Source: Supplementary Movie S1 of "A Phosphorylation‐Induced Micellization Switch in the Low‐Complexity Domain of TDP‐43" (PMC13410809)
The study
The authors use simulations, light scattering, electron microscopy and fluorescence imaging to ask how phosphorylation of the disordered C-terminal low-complexity domain (LCD, residues 267-414) of TDP-43 affects its self-assembly. Earlier work reports that the unmodified LCD can phase separate.

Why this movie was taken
It shows the unphosphorylated LCD (no kinase, no ATP) and serves as the control for the phosphorylated protein. There are no cells: purified recombinant protein at 50 µM is diluted into buffer with 150 mM NaCl, pH 7.5, at room temperature. Red is the dye LD655 on a trace of labelled LCD (A366C, 10 nM, about 1 in 5000 molecules), so brightness reports where LCD is. The glass well is coated with Pluronic to limit sticking and surface nucleation. Single-plane spinning-disk confocal images at the chamber bottom, 60x, one panel. One frame per 60 s, 61 frames, clock in minutes (0 to 60; 0 is the first frame acquired). Scale bar 50 µm; field about 222 µm wide.

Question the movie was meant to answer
How is the unphosphorylated LCD distributed in solution, and does this change over an hour?

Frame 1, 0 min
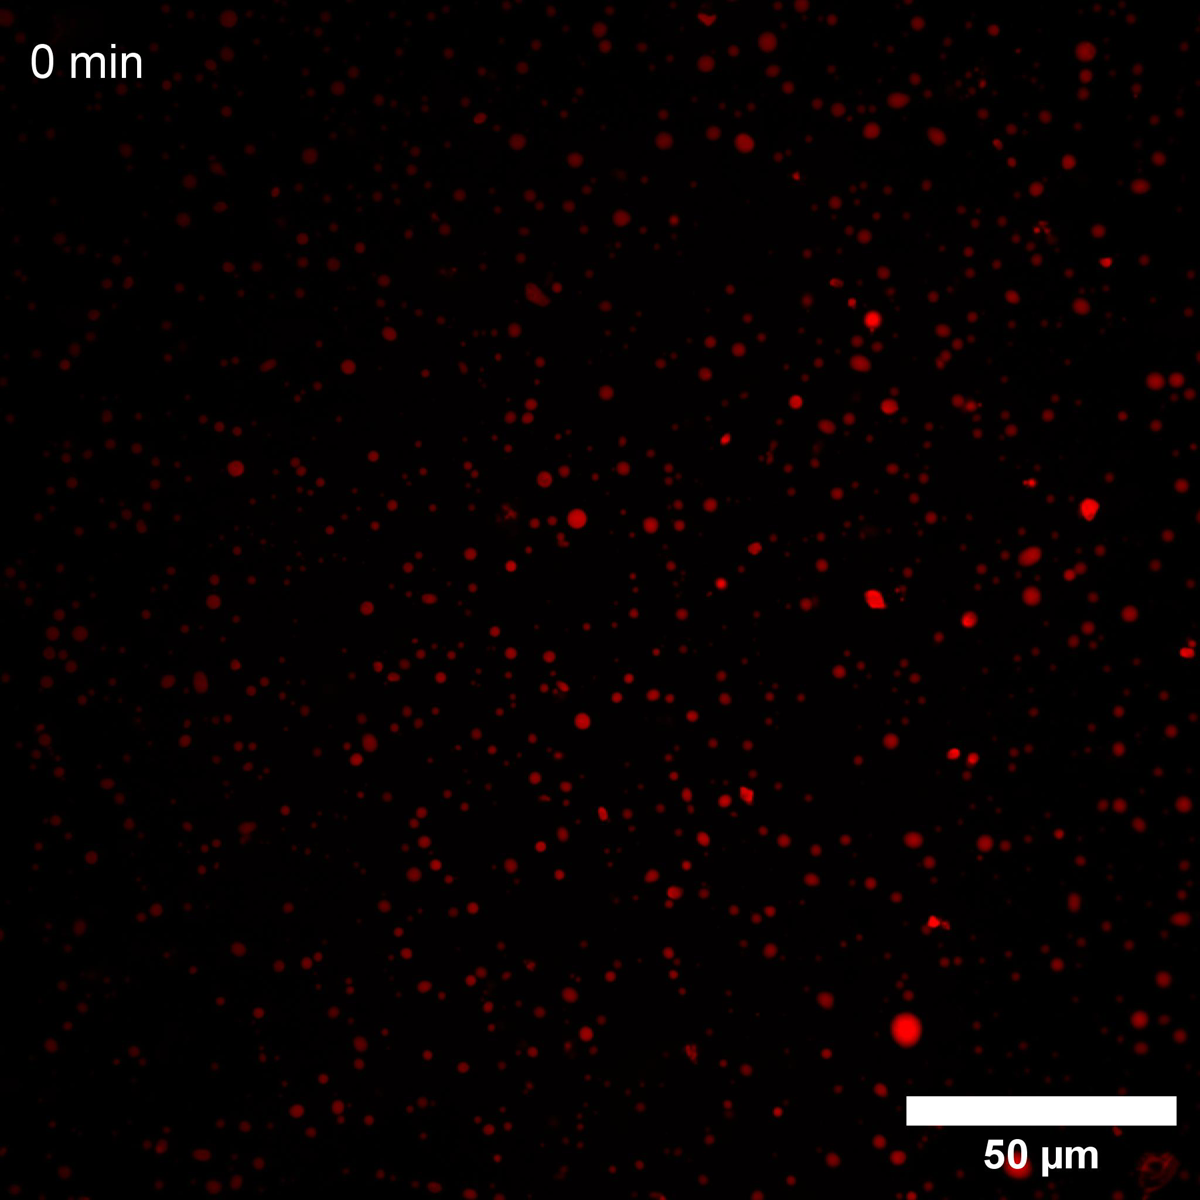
The film follows one purified protein, the TDP-43 LCD, with no cells, kinase or ATP. The chain is largely disordered, rich in glycine, serine, asparagine and glutamine with scattered aromatic residues, and other work finds a short helix-forming stretch around residues 320-340 whose hydrophobic residues drive helix-helix assembly (PMC12658102). Helix-helix and other hydrophobic or aromatic contacts are weak and brief, but each chain can make several. Above a saturation concentration, these contacts outweigh the entropy of mixing, and the protein splits into a dense and a dilute phase. The chain carries a small net positive charge; simulations find that its repulsion weakens as salt rises, although hydrophobic contacts dominate (PMC10996529). The movie asks how the LCD distributes without phosphates, and whether that changes over an hour.

The LCD has already demixed by the first frame, so nucleation happened earlier, during mixing and setup. Roughly 800 separate condensates, mostly 1-3 µm across with one near 6 µm, stand against a nearly dark dilute phase, showing strong enrichment of the labelled protein. Most are round, as surface tension would make a liquid, but shape alone does not prove fluidity. A few brighter, angular bodies may be clusters or early solid-like aggregates. The dimmer condensates at one side need not hold less protein; uneven light or a tilted focal plane could cause this.

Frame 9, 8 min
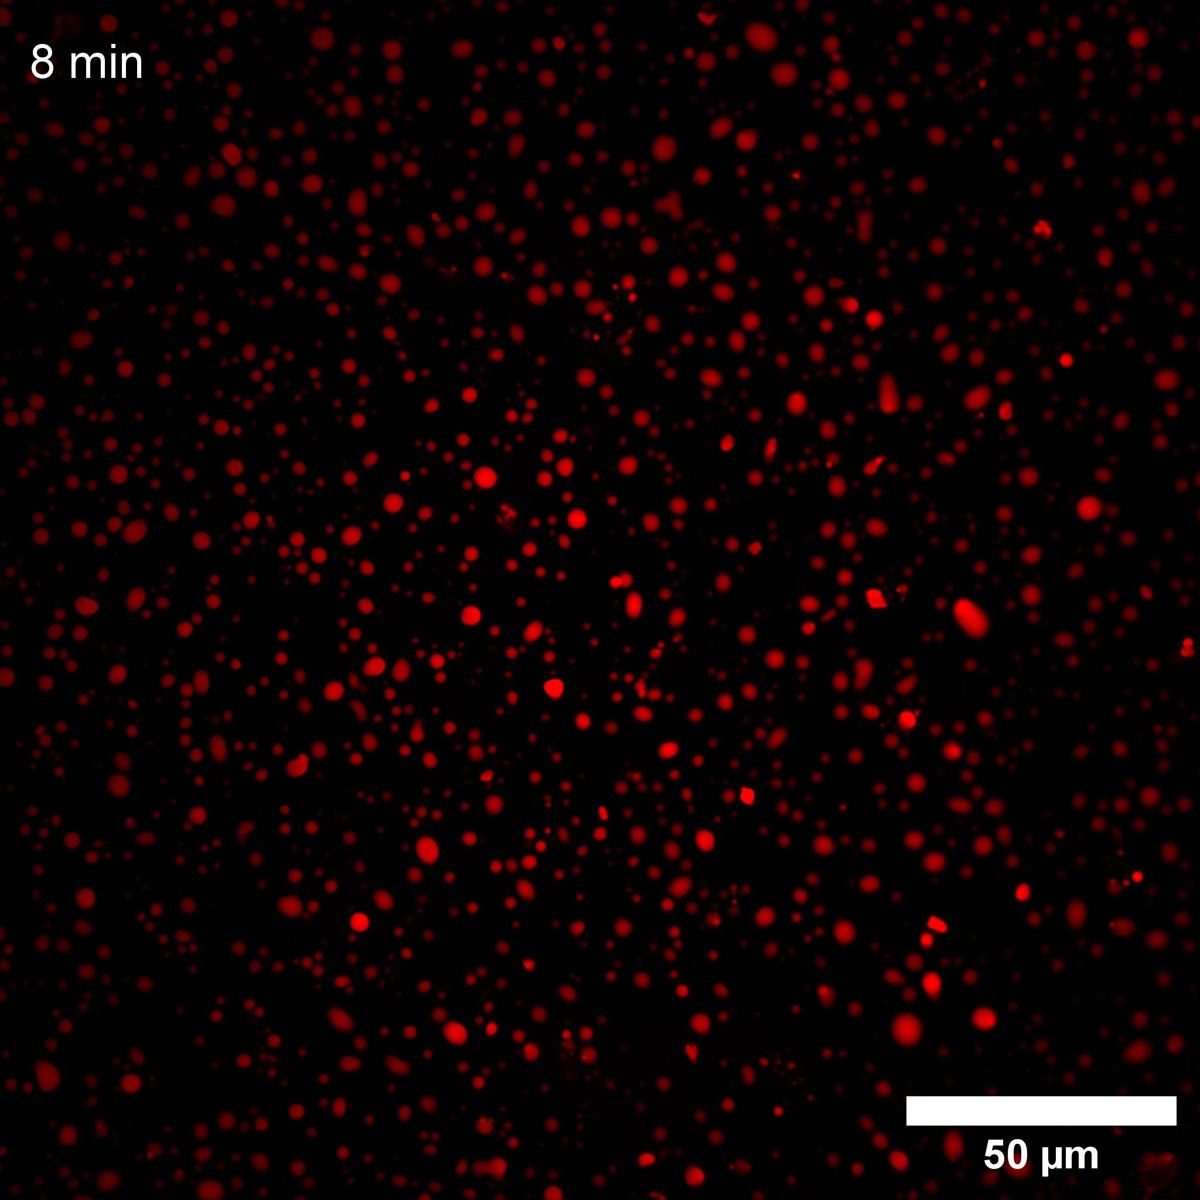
The LCD condensates are accumulating on the chamber floor, probably because the dense phase sinks. Their number rises from roughly 800 to 1150 by 8 min and the floor they cover doubles to about 10%. About 30-35 new ones wider than 2 µm appear each minute in spots that were empty, and newcomers arrive at nearly their final size. Isolated earlier ones hold their place, with diameters changing by about 3% or less. This favours arrival from above over new nucleation or growth from the dilute phase, so the rise need not mean more protein has demixed.

Crowding also brings condensates into contact. One small condensate gains a partner by 6 min, forming a two-lobed body that is a smoother oval a minute later, as expected of liquid-like fusion. It is not yet round at 8 min (about 5 by 3 µm), suggesting a viscous interior or drag from the glass. Several angular bodies keep their outlines throughout, which strengthens the guess that they are solid-like. The initially dim side brightens about 1.4-fold in the same places while the opposite side fades to about 0.7, so a small focus shift across a tilted floor is likelier than uneven illumination alone. Brightness therefore does not measure enrichment.

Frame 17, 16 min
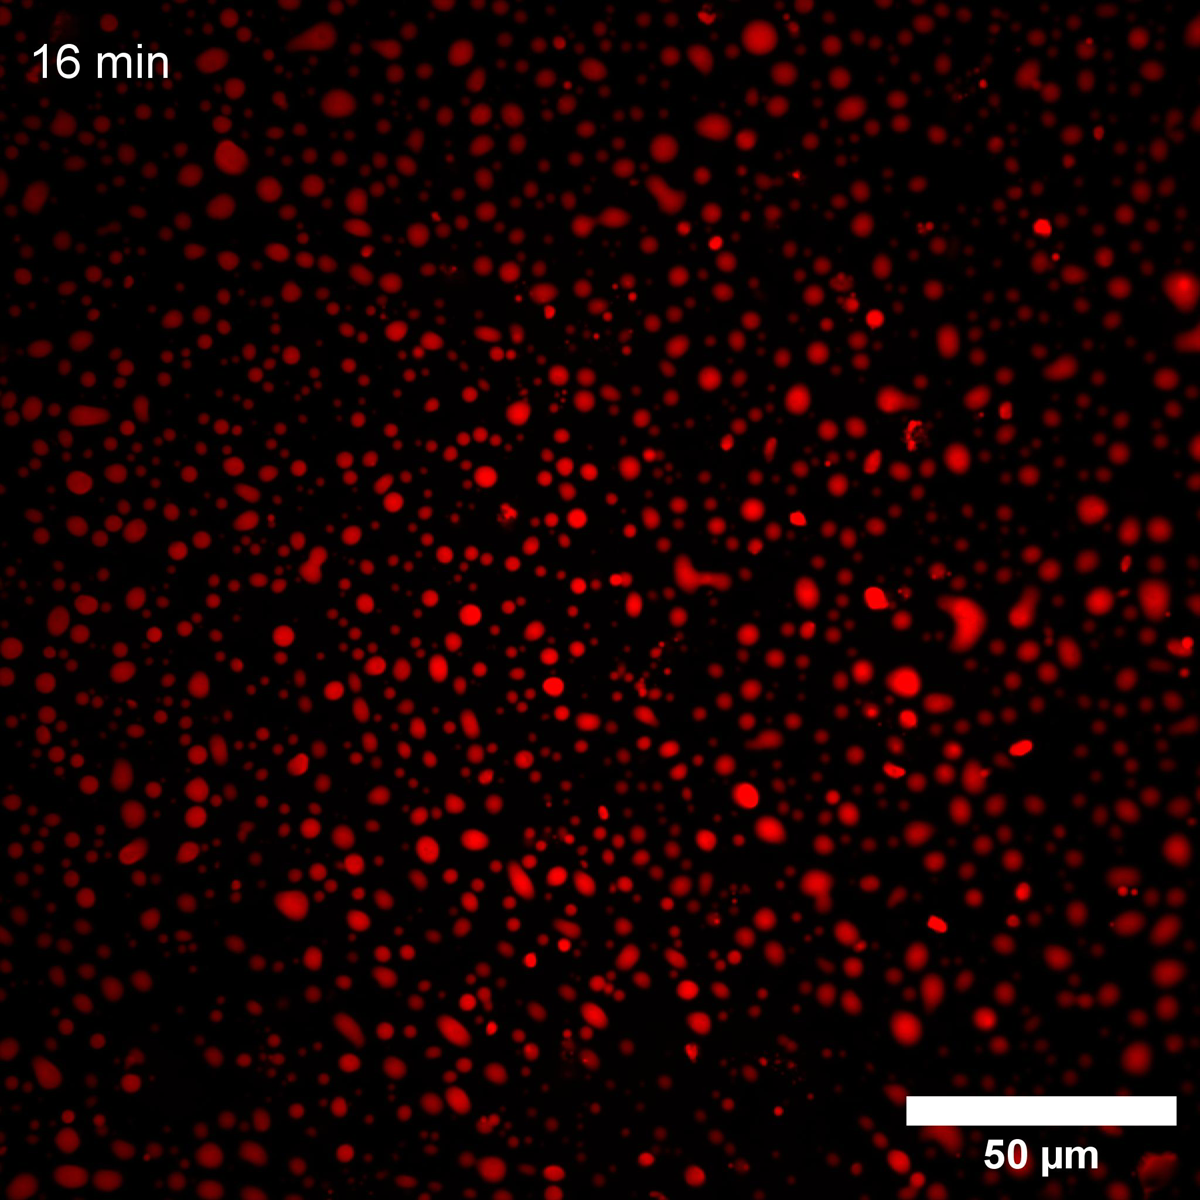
The LCD condensates are now coarsening by coalescence, while newcomers, probably settling from above, keep supplying material and often trigger the joining. Joining events double to about ten per minute, and in more than half of those seen so far the merged body gains clearly more signal than its parts held. The large oval condensate gains a bright neighbour at its edge by 15 min, and one minute later the two have become a single crescent. An L-shaped body forms similarly: a bright sphere appears between an elongated condensate and its neighbour at 15 min, and all are joined by 16. Isolated condensates 1.5-2.5 µm wide neither shrink nor grow measurably beside large ones, so Ostwald ripening, in which large droplets grow at the expense of small ones, is not detectable.

Joining takes about a minute, but rounding can be much slower: that oval only shortened from about 8.3 to 7.2 µm, with its 5 µm width unchanged, in the seven minutes before it merged. Friction or pinning at the glass, high viscosity, or early stiffening could each explain this.

I should narrow the earlier solid-like guess. One angular body has become a larger, smooth oval and a lobed cluster has compacted, so angularity alone does not mean solid. Another still keeps a corner.

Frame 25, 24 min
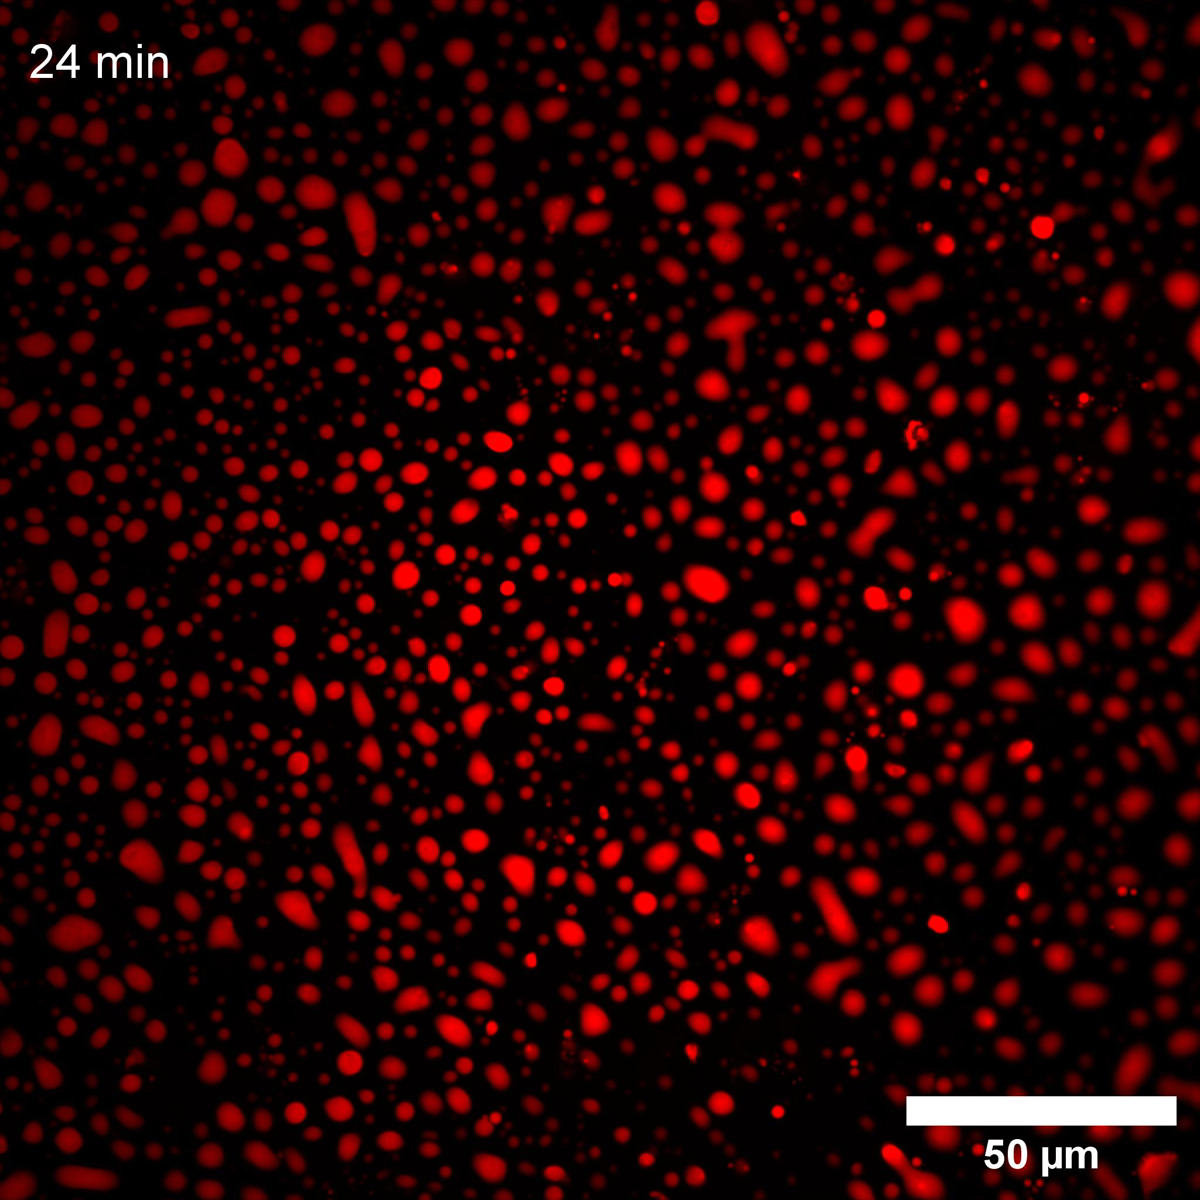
The LCD condensates still flow and merge, so at least many of them remain liquid-like at 24 min. Joining has risen to about 15 events per minute, and their number has begun to fall slightly. The L-shaped body draws into an oval about 8 by 5 µm by 19 min, lengthens to 12 µm at 21 min, probably as it takes in a neighbour, and is a smooth, larger oval by 23-24 min. The crescent fills in by about 19 min and is nearly round. Surface tension is probably pulling the protein inward as weak LCD contacts break and re-form, letting chains rearrange. Relaxing a roughly 10 µm body over minutes suggests a viscous fluid, though drag from the glass could also slow it.

Relaxation is uneven. A small bright condensate appears in the gap between a lobed condensate and its neighbour at 17 min, making a rod about 16 µm long. The rod smooths and shortens to about 13 µm by 24 min but is far from round. Greater length, stronger surface contact or local stiffening could explain the delay. A few ragged clusters barely change, so they remain candidates for solid-like material. Larger condensates now cover about a fifth of the floor, while many small ones survive beside them, still favouring coalescence plus settling over ripening.

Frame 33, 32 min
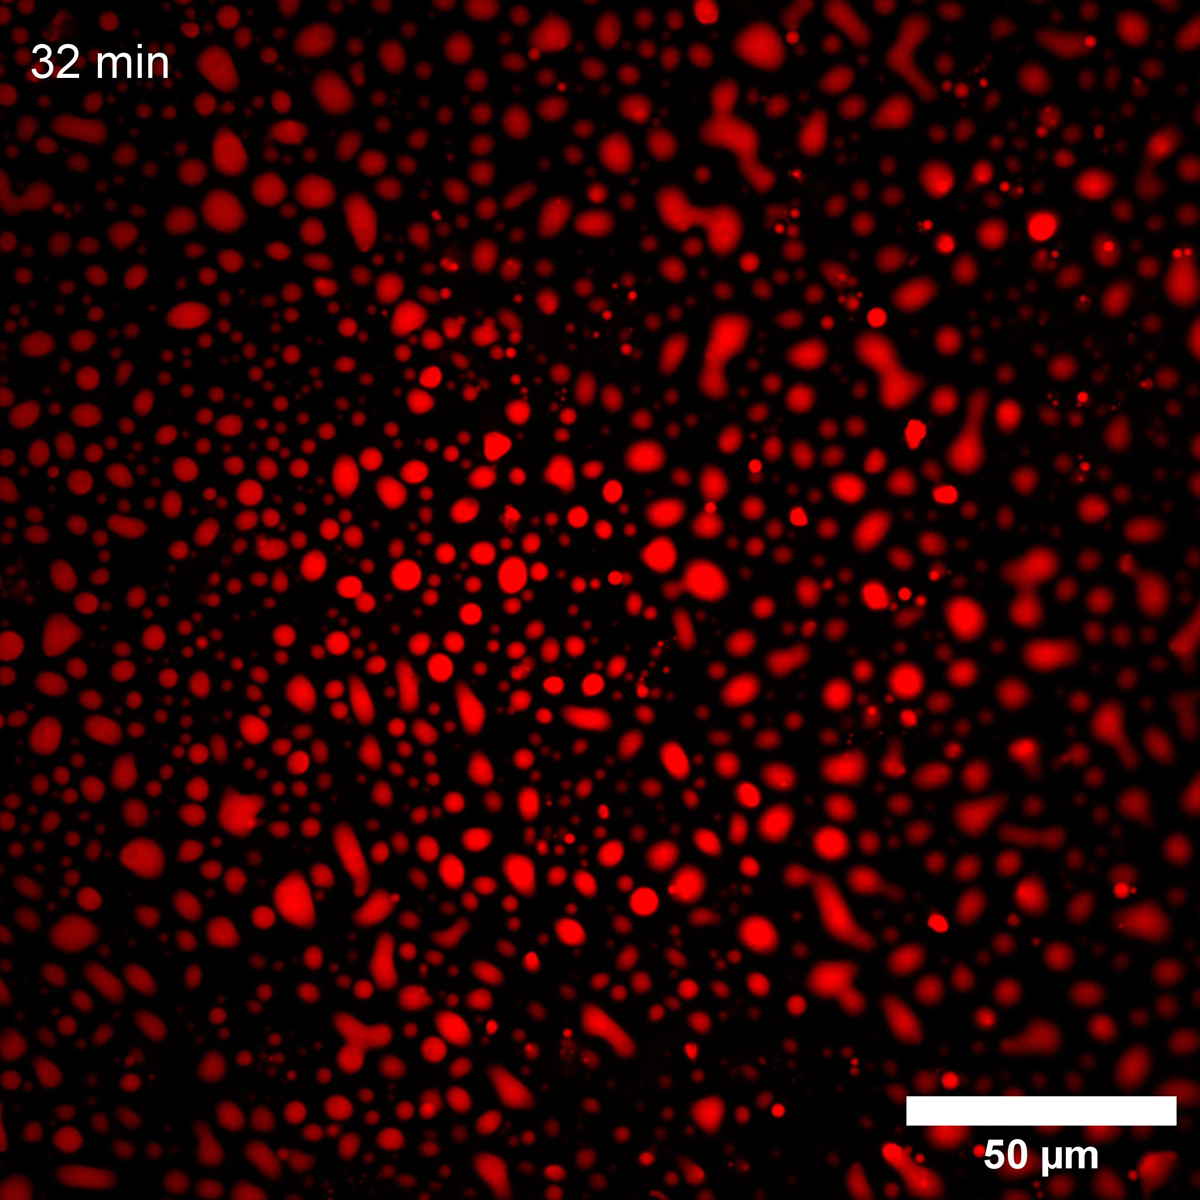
The LCD condensates are now joining faster than the larger ones can round up, so bodies with necks and branches accumulate. The T-shaped condensate first relaxes into a compact drop by about 27 min; a small condensate then appears between it and a neighbour at 28 min, and the three become a dumbbell by 32. A nearby pair fuses into an oval and is then bridged to its own neighbour, and several other dumbbells and a Y-shaped body appear. This need not mean the protein is gelling. A body that can round up in three minutes is bridged again before it finishes, because crowding shortens the wait for the next merger. The rods fit this in part: a short one draws into an oval by 32 min, while longer ones stay elongated, though pinning or local stiffening could also hold them.

Large condensates still appear within a minute. At 30 min an oval about 7 by 5 µm has replaced two smaller neighbours seen at 29 min, probably through arrival from above combined with merging.

A ragged, hollow cluster becomes compact by about 29-31 min. Its outer outline barely moves while its gap fills, so liquid entering a fixed framework is more likely than relaxation, and it remains a solid-like candidate.

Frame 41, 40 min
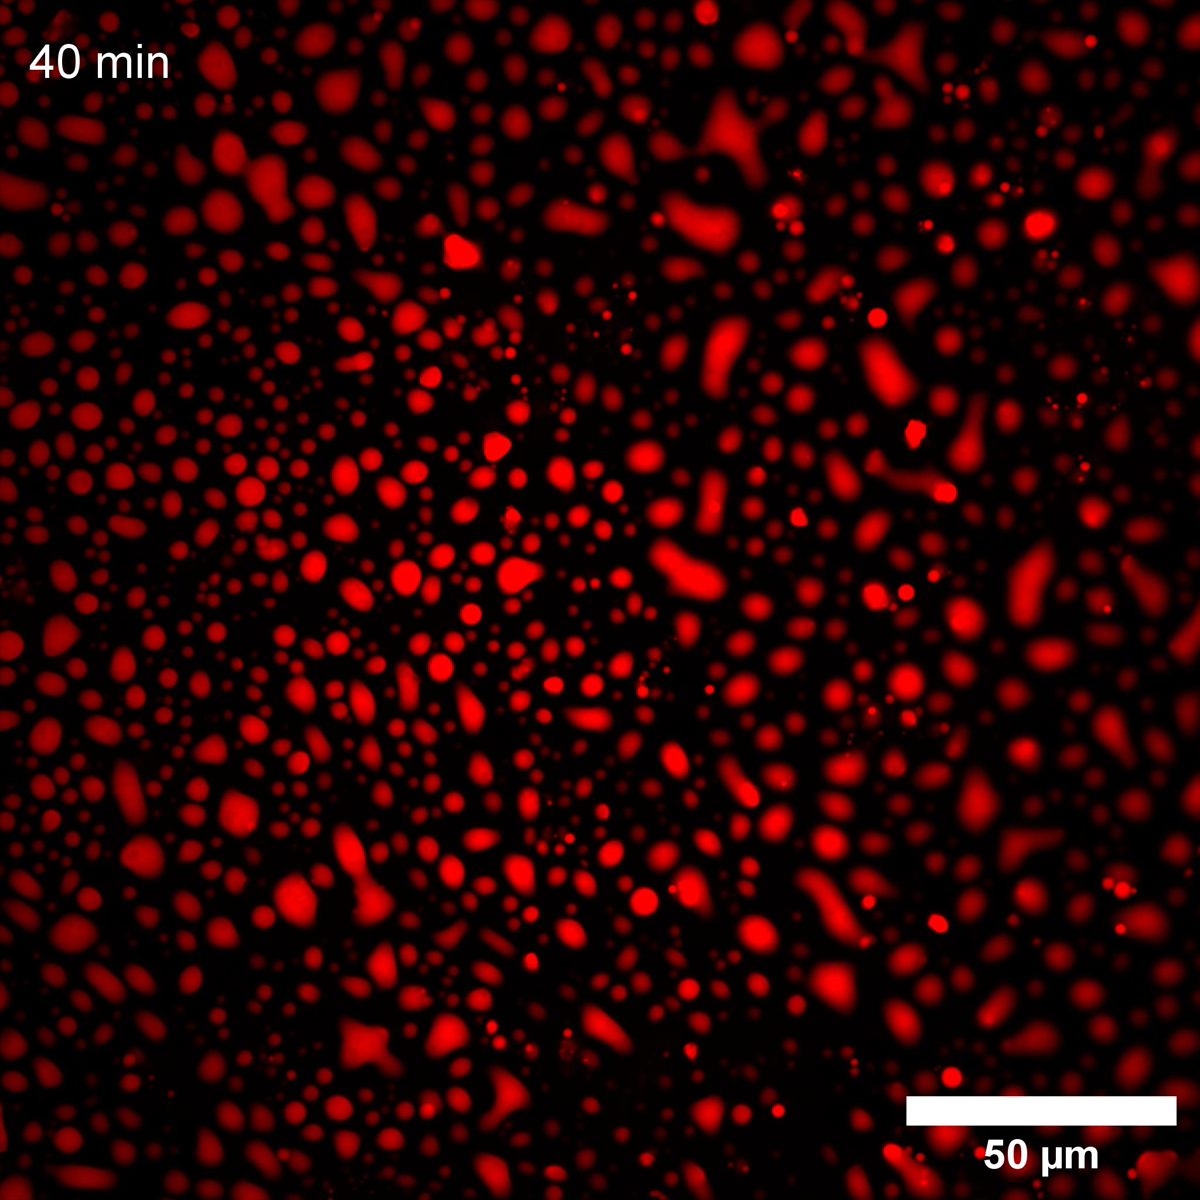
The LCD condensates still flow at 40 min, but the floor has quietened: newcomers wider than 2 µm fall to two or three per minute and joining events to about seven, roughly half the earlier rate. Probably fewer condensates remain above to settle and bridge their neighbours. Those that do join relax in two steps: necks usually fill within minutes, while final rounding lags. Two large neighbours remain separate until about 37 min, join by 39 min, and form a smoother rod a minute later. An earlier dumbbell fills its waist by about 35 min and becomes bean-shaped. The Y-shaped body fills into a triangle by 34 min, then gains a fourth neighbour at 39 min, which makes it star-like. Surface tension pulls hardest where curvature is sharp, so it would fill necks first.

Size alone does not explain slow rounding: undisturbed elongated condensates, small and large alike, lose only about a tenth of their excess length in these eight minutes. Pinning at the glass is probably holding their edges, though local stiffening remains possible.

A bright, angular body about 6 µm across appears at 33 min, probably settling from above. It takes in a neighbouring condensate and fills a notch by 36-37 min, yet its outer corners stay to 40 min. It may be liquid with a pinned edge, or liquid around a solid part; shape cannot decide.

